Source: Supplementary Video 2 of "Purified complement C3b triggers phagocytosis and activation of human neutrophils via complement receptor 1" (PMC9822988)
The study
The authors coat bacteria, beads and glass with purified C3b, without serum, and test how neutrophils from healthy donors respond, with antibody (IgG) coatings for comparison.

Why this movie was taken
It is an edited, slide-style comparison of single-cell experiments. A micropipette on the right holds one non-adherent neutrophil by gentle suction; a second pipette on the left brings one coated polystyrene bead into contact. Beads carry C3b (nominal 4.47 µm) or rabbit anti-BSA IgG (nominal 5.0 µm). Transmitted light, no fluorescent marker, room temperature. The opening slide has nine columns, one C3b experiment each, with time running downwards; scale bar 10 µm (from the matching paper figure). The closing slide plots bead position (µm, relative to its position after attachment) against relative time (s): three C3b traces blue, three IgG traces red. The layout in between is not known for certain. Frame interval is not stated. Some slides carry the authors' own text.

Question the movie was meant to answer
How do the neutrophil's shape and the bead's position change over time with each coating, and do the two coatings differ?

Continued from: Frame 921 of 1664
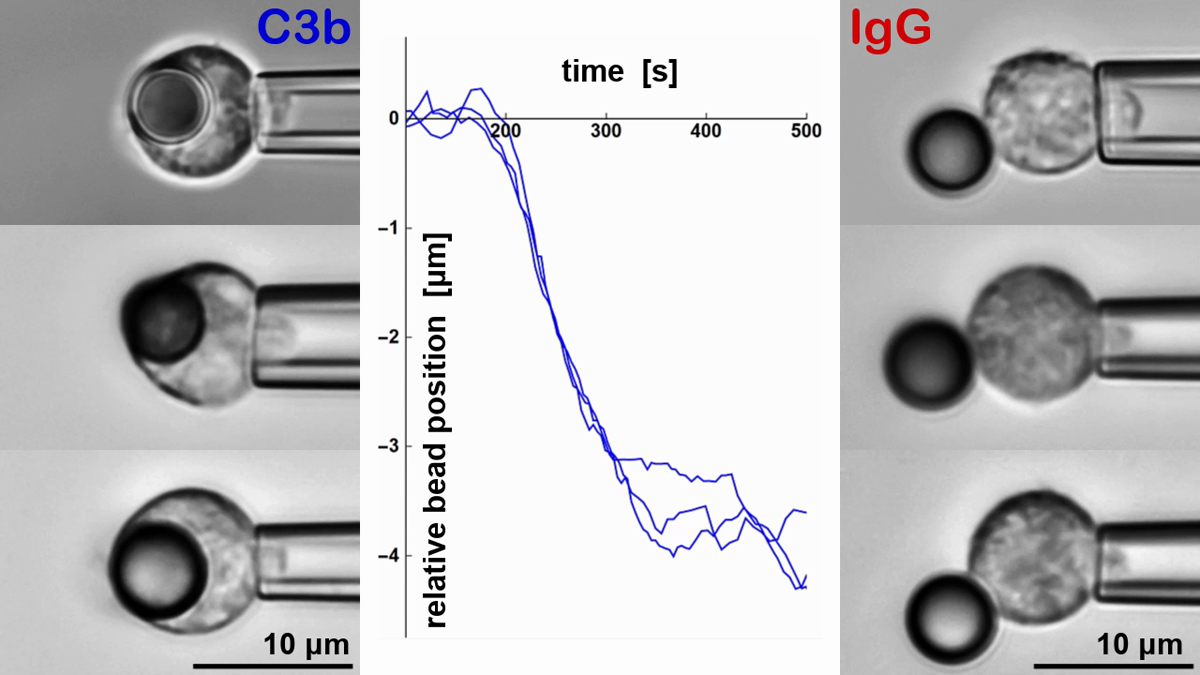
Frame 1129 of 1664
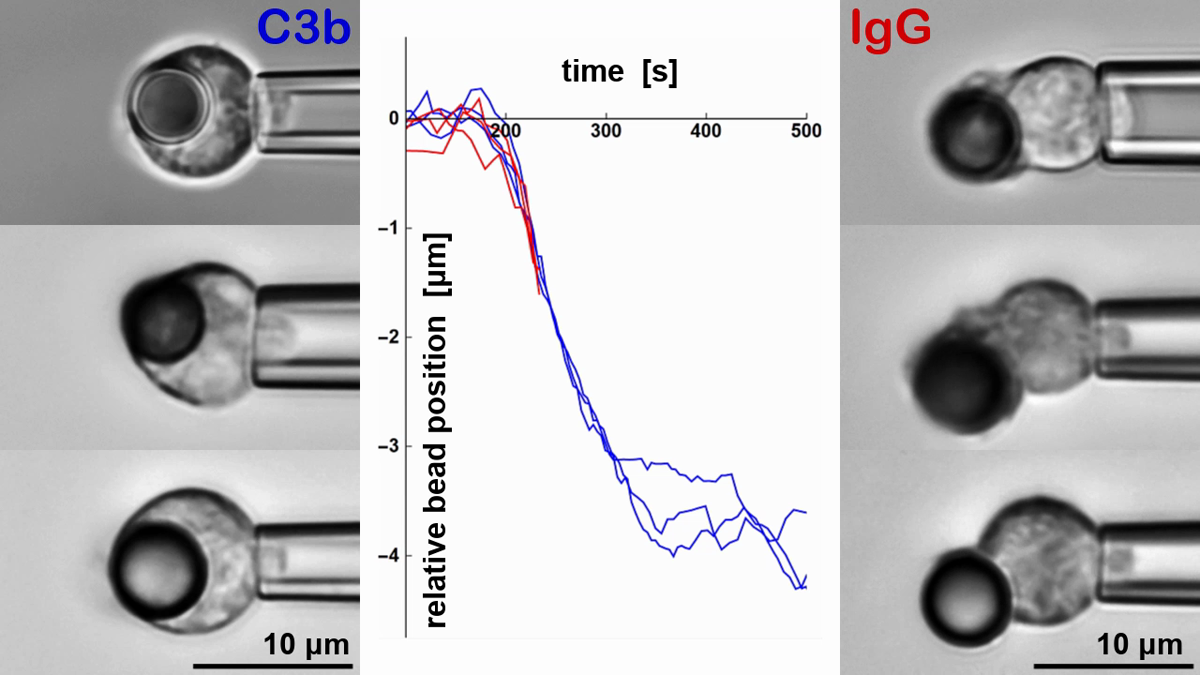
The neutrophils have now begun engulfing the IgG beads, with mechanics close to those seen with C3b. The middle cell raises a ruffle beside the contact while all three traces are still near baseline, then spreads membrane toward the bead's far side as the bead shifts sideways and starts inward. That one-sided protrusion probably pushes the bead laterally. The top cell covers its bead similarly; the bottom cell draws its bead into a notch with little visible ruffling. FcγR signalling probably drives local actin assembly here, while tension or contractility pulls. The middle cell's round body also looks smaller, consistent with cytoplasm moving into the cup.

From about 200 s the IgG traces fall together to roughly −1.2 to −1.6 µm by 235 s, overlapping the C3b slope. One starts near −0.3 µm, an offset rather than early pulling. This supports shared pulling machinery, but possible alignment of the traces still leaves the lags uncompared, and the late phase is yet to come.

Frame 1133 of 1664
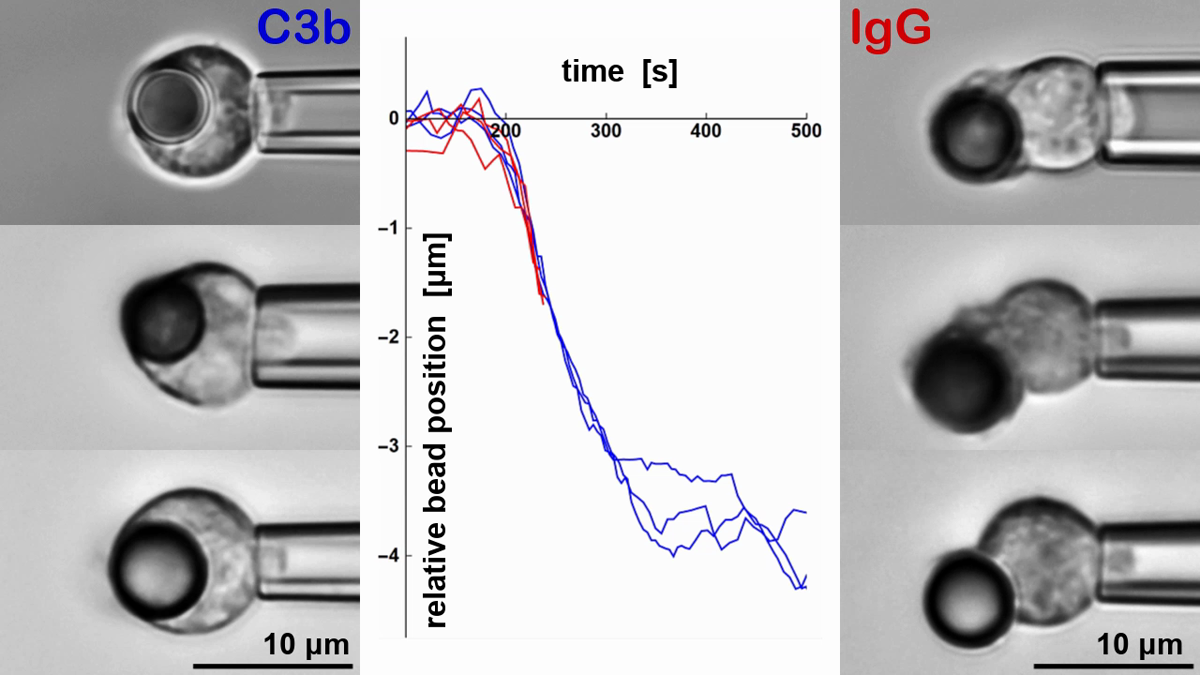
The neutrophils are still in the steady inward-pull phase of IgG uptake, and only a few seconds of it have passed. The longest IgG trace gains about 0.1 µm, to roughly −1.7 µm. That is no larger than the noise on its own, but it continues the existing slope of about 0.03 µm/s along the C3b curves, with no pause or reversal. Cortical tension or contractility is therefore probably still drawing the beads in while the cups remain open.

Cell shape barely changes. The top cell holds thin membrane along both flanks of its bead, a more even cup than the middle cell's, whose ruffled membrane is bulkier on one side. This suggests that an uneven cup is a feature of individual cells rather than of the IgG coating. The slight brightening of the top bead's centre is most likely a change of focus, so it is not evidence of deeper uptake.

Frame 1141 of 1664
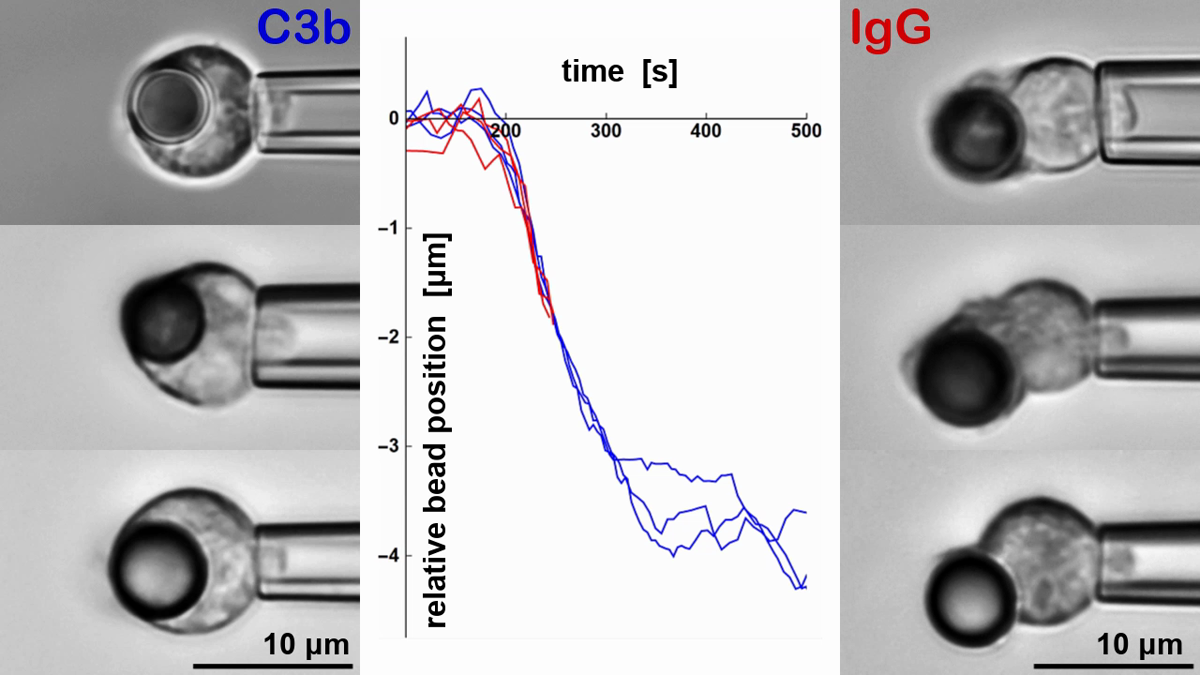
The neutrophils are still drawing the IgG beads inward, and the middle cell is also advancing its cup. Its membrane now forms a clearer pointed lip beyond the bead's far side, while the bead shifts slightly back toward the body. The leading edge therefore moves outward, by about 0.2 µm, as its cargo moves inward. Actin assembly at the rim, with tension or contractility pulling on the bead, probably explains these opposite movements; neither force is measured directly. The bottom cell, with little visible ruffling, changes much less.

The longest IgG trace reaches about −1.9 µm near 245 s, roughly 0.2 µm deeper, still along the C3b curves. There is no sign yet of the slowing that C3b uptake showed after about 310 s.

The top bead switches between bright and dark together with the look of its holding pipette, so the focal plane changed and this says nothing about uptake.

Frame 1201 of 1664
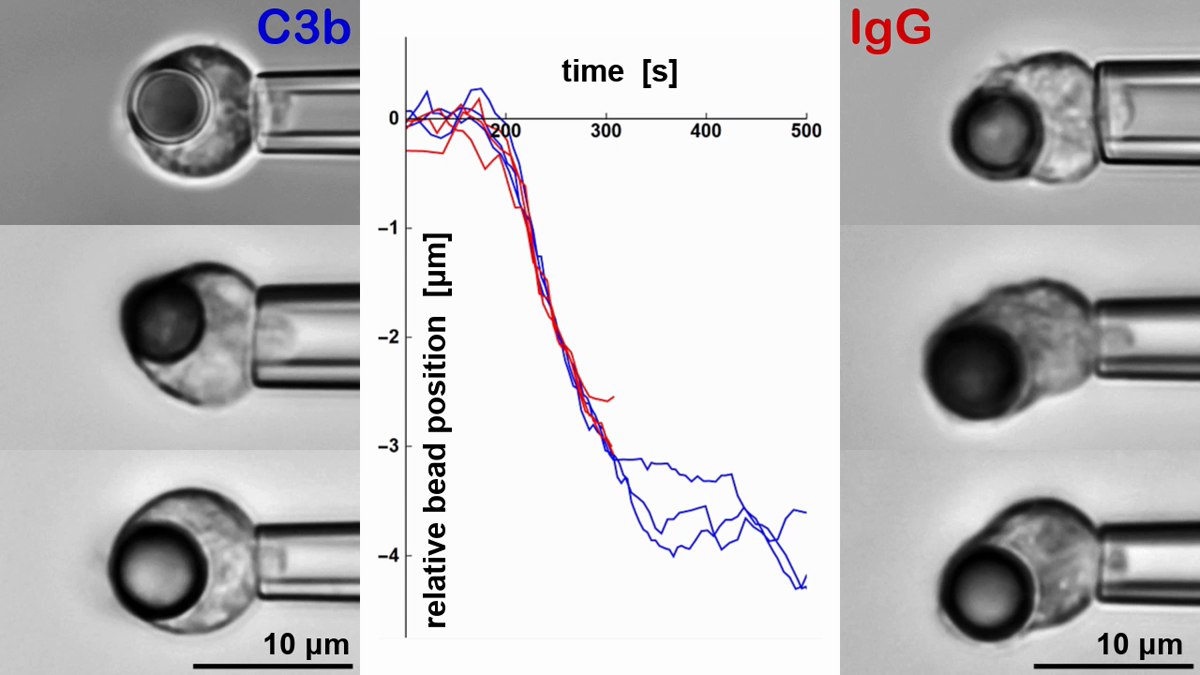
The neutrophils have brought IgG uptake into its later phase, pulling the beads deeper while the cups close around them. The top and bottom cells draw their beads well into the body, and the bottom cell's notch largely fills in. On the middle cell, the pointed lip subsides into a thin layer following the bead, and the hollow between cup and body becomes shallower. Rim protrusion is probably ending as tension or contractility pulls cup and body together; sealing cannot be seen.

Two IgG traces reach about −3 µm by 305 s, still along the C3b curves. Both coatings ease to roughly 0.02 µm/s after about 250 s, so inward movement slows before the C3b plateau I emphasised earlier. The third IgG trace stalls near −2.6 µm from about 285 s, perhaps the middle cell, whose bead moves least. One C3b cell also stalled, though deeper, so this may be cell-to-cell variation rather than a coating effect.

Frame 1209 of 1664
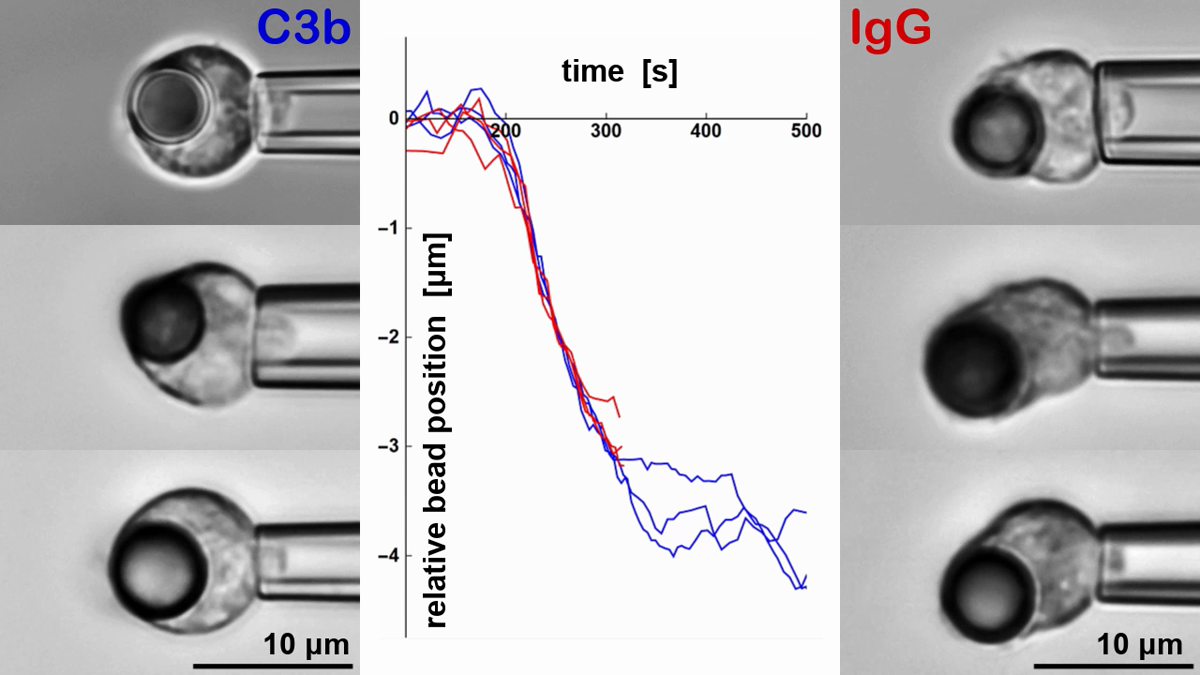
The neutrophils are still in the late phase of IgG uptake, and over these roughly 10 s their shapes barely change. Thin membrane still follows the middle cell's bead, with a shallow hollow remaining between bead and body, and no new ruffle rises on any cell. Rim protrusion therefore appears largely spent, while cortical tension or contractility probably continues to pull.

The lagging IgG trace dips from about −2.55 to −2.7 µm near 313 s. The middle cell's bead, probably the one behind this trace, does not move measurably closer to its holding pipette meanwhile. The dip is therefore within the noise, and the stall, now about 30 s long, has not clearly ended.

The other two traces lie near −3.0 and −3.15 µm at about 315 s and begin to separate, close to the depth and relative time at which the C3b curves diverged. Whether the IgG beads now plateau similarly remains to be seen.

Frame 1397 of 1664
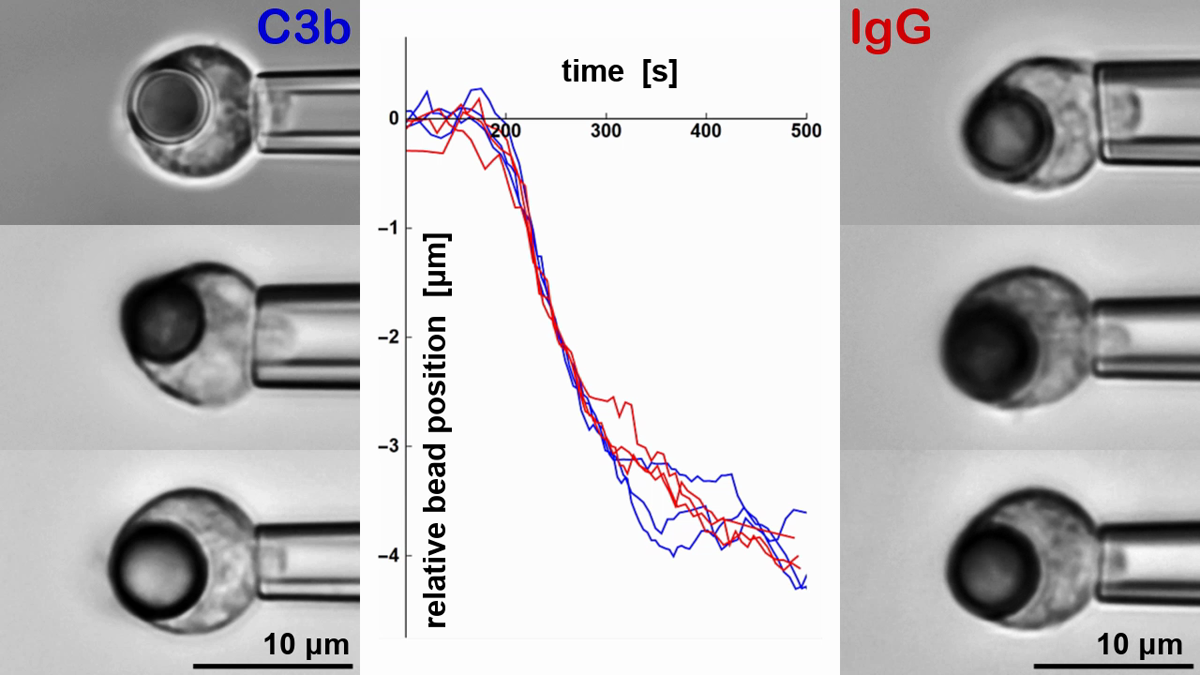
The neutrophils complete the visible part of IgG uptake and round up around their beads. Shallow hollows between bead and body fill in, most clearly on the middle cell, whose stretched outline becomes nearly round as its bead moves closer to the holding pipette. No new cup rises. Cortical tension is probably restoring a compact shape after rim protrusion ends; phagosome sealing remains unseen, and the beads stay near the cell front.

The lagging trace drops from about −2.6 to −3.0 µm between 320 and 335 s and rejoins the others by about 375 s, so its stall lasted roughly 40 s. If this is the middle cell, its bead moves only about 0.1 µm toward the pipette during that drop, so part of the catch-up is probably the cell changing shape rather than a stronger pull. All three traces then deepen at around 0.005 µm/s, ending near −3.8 to −4.1 µm by 490 s; one is a straight line after about 415 s, so its course there is not resolved. Two C3b cells reached about −3.8 to −4.0 µm earlier and then fluctuated, whereas the IgG approach is more gradual. With three cells per coating and different bead sizes, the shared pull and similar end depth are firmer conclusions than that late difference.

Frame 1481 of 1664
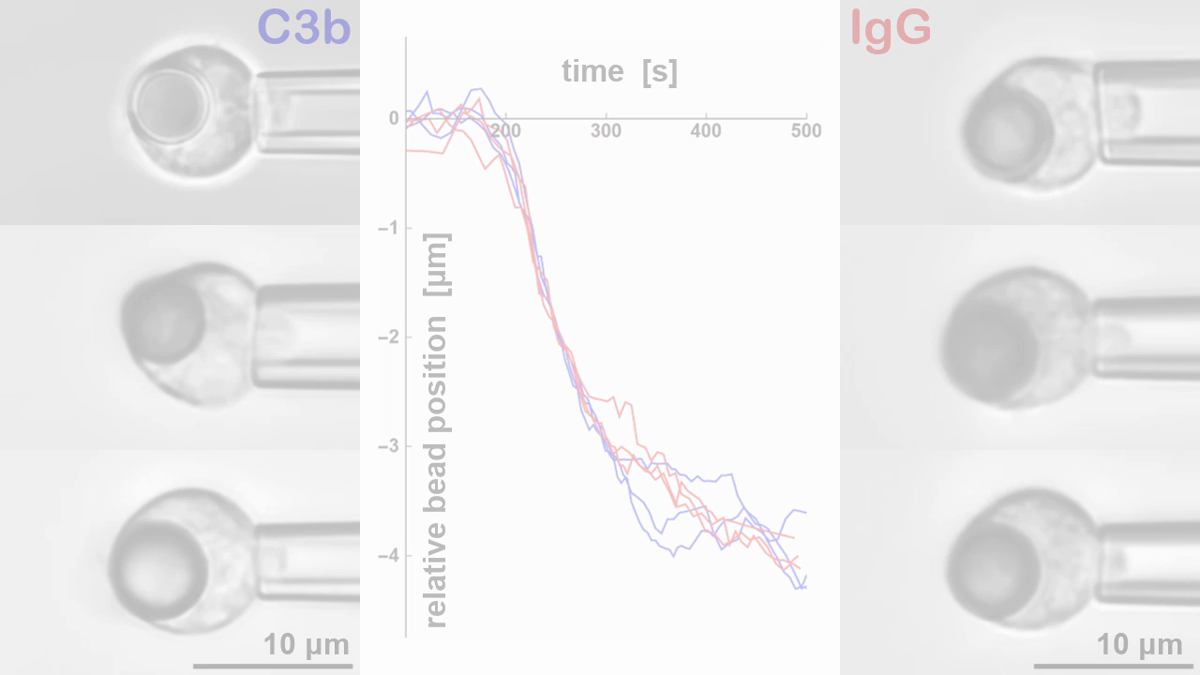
The neutrophils did nothing further: all six stay compact around their beads, with no new ruffle, release or inward step, and the traces are unchanged. The held stills are fading out, so the paler granules and outlines do not indicate degranulation or swelling.

The finished comparison shows that C3b without serum can drive an uptake programme mechanically very like that for IgG: local membrane spreading, an inward pull that overlaps with it, then rounding up. The final IgG depths fall within the C3b spread of about −3.6 to −4.3 µm, so the more gradual IgG finish I noted is weak evidence for a coating effect. Relative to nominal bead diameter, C3b beads moved about 80-96% and IgG beads about 76-82%, a small gap that the bead sizes or sampling could explain. Different receptors therefore probably converge on shared actin and tension machinery, although neither receptors nor actin are labelled, and possible alignment of the traces leaves the lag after binding uncompared.

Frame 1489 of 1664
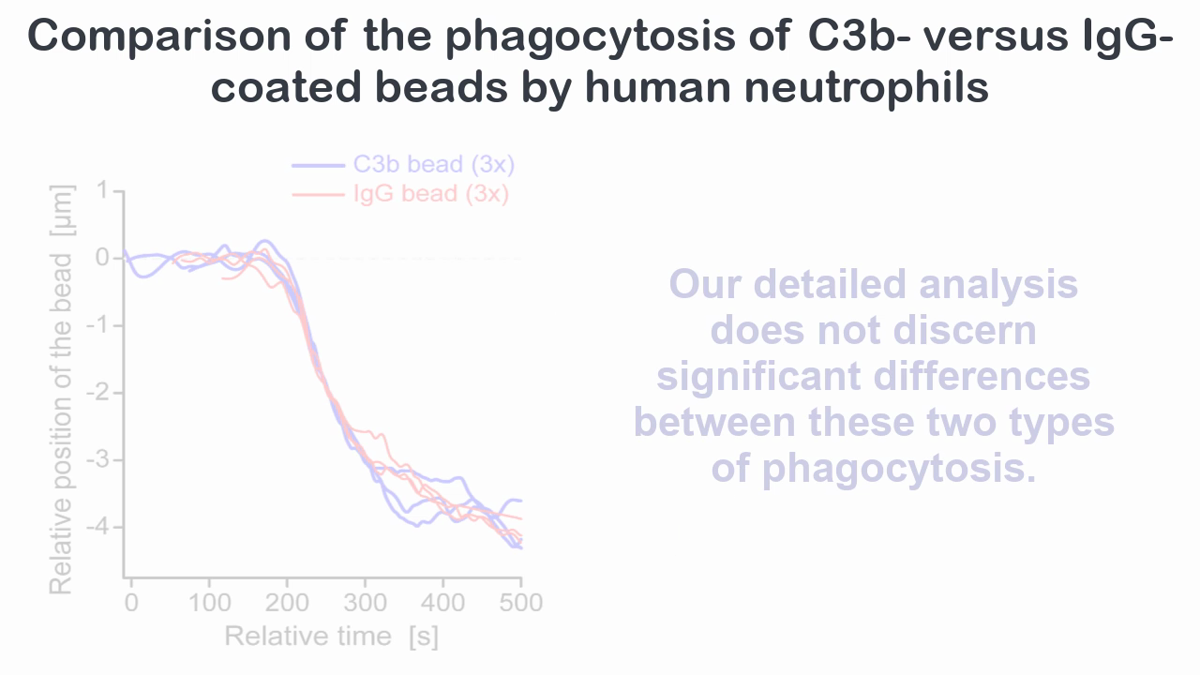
No neutrophil is in view, but the closing graph shows more of the pre-uptake phase. With either coating, the cells hold their beads near zero before pulling. Two C3b beads stay there for about 200 s; the early 0.3 µm dip of one reverses, so it is not the start of uptake.

The traces begin at different relative times, two C3b traces near 0 s and the third near 75 s, the IgG traces near 55, 65 and 120 s, yet all turn inward around 200 s. This supports my suspicion that they were aligned on the pull. Nor does a trace have to start at attachment. The paper's first movie shows the top C3b cell with a clock: the bead touches at 44 s, and the stage at which it starts inward here corresponds to roughly 470 s. That neutrophil therefore carried its bead for about seven minutes before pulling, perhaps while receptor signalling built up to the actin response; the movie skips most of that wait, and the other lags are unknown.

The authors state that their analysis "does not discern significant differences". That fits complement and Fcγ receptors probably sharing one pulling machinery, although three cells per coating cannot establish equivalence or compare lags reliably.

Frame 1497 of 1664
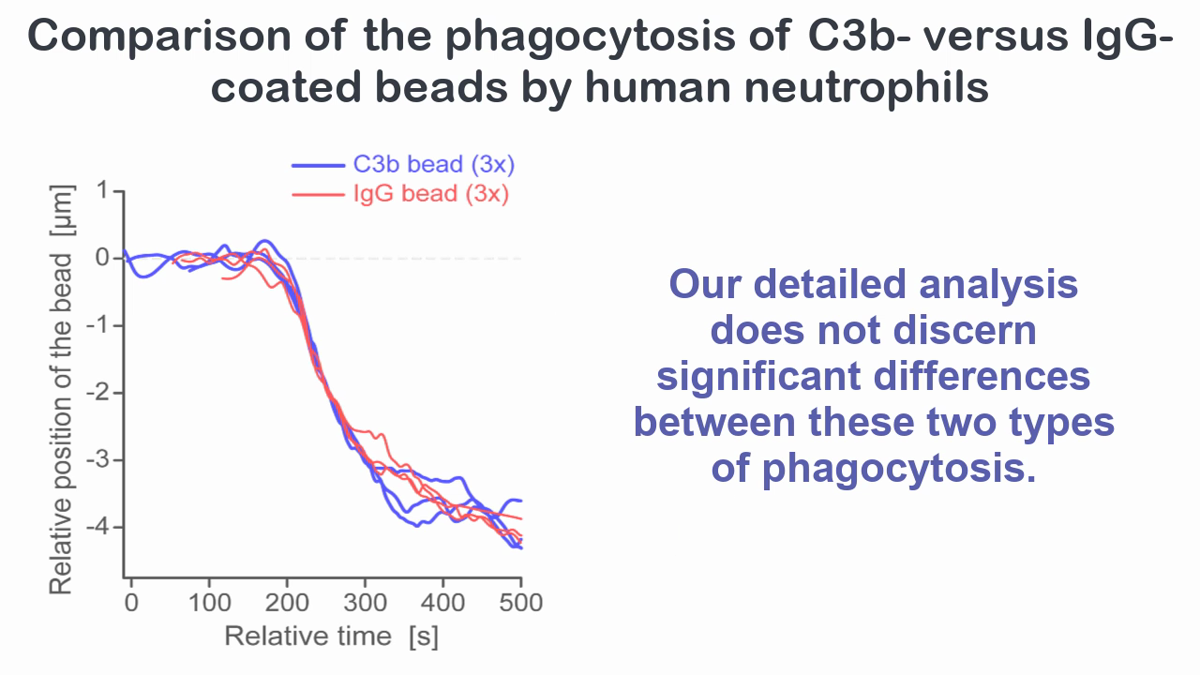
The neutrophils add no new behaviour here: the closing graph is still fading in, and its six traces are unchanged.

Now easier to read, the curves are tightest near −2 µm at about 250 s and spread to roughly 0.7-0.8 µm at times during the next 100 s. Aligning the traces in time could bring them together at one point, but a simple shift would not give them the same slope. The shared inward speed of about 0.03 µm/s is therefore the firmest kinetic similarity between C3b and IgG uptake. It suggests that, once pulling starts, cell-wide mechanics such as cortical tension, contractility and viscous resistance set the pace more than the receptor engaged. In other work, neutrophils drew in antibody-coated and zymosan targets at an indistinguishable 33 nm/s (PMC3029235), which fits.

The late spread occurs within both coatings, probably because each cell meets different local resistance as it closes its cup and rounds up. Bead position cannot reveal differences in signalling or phagosome maturation.

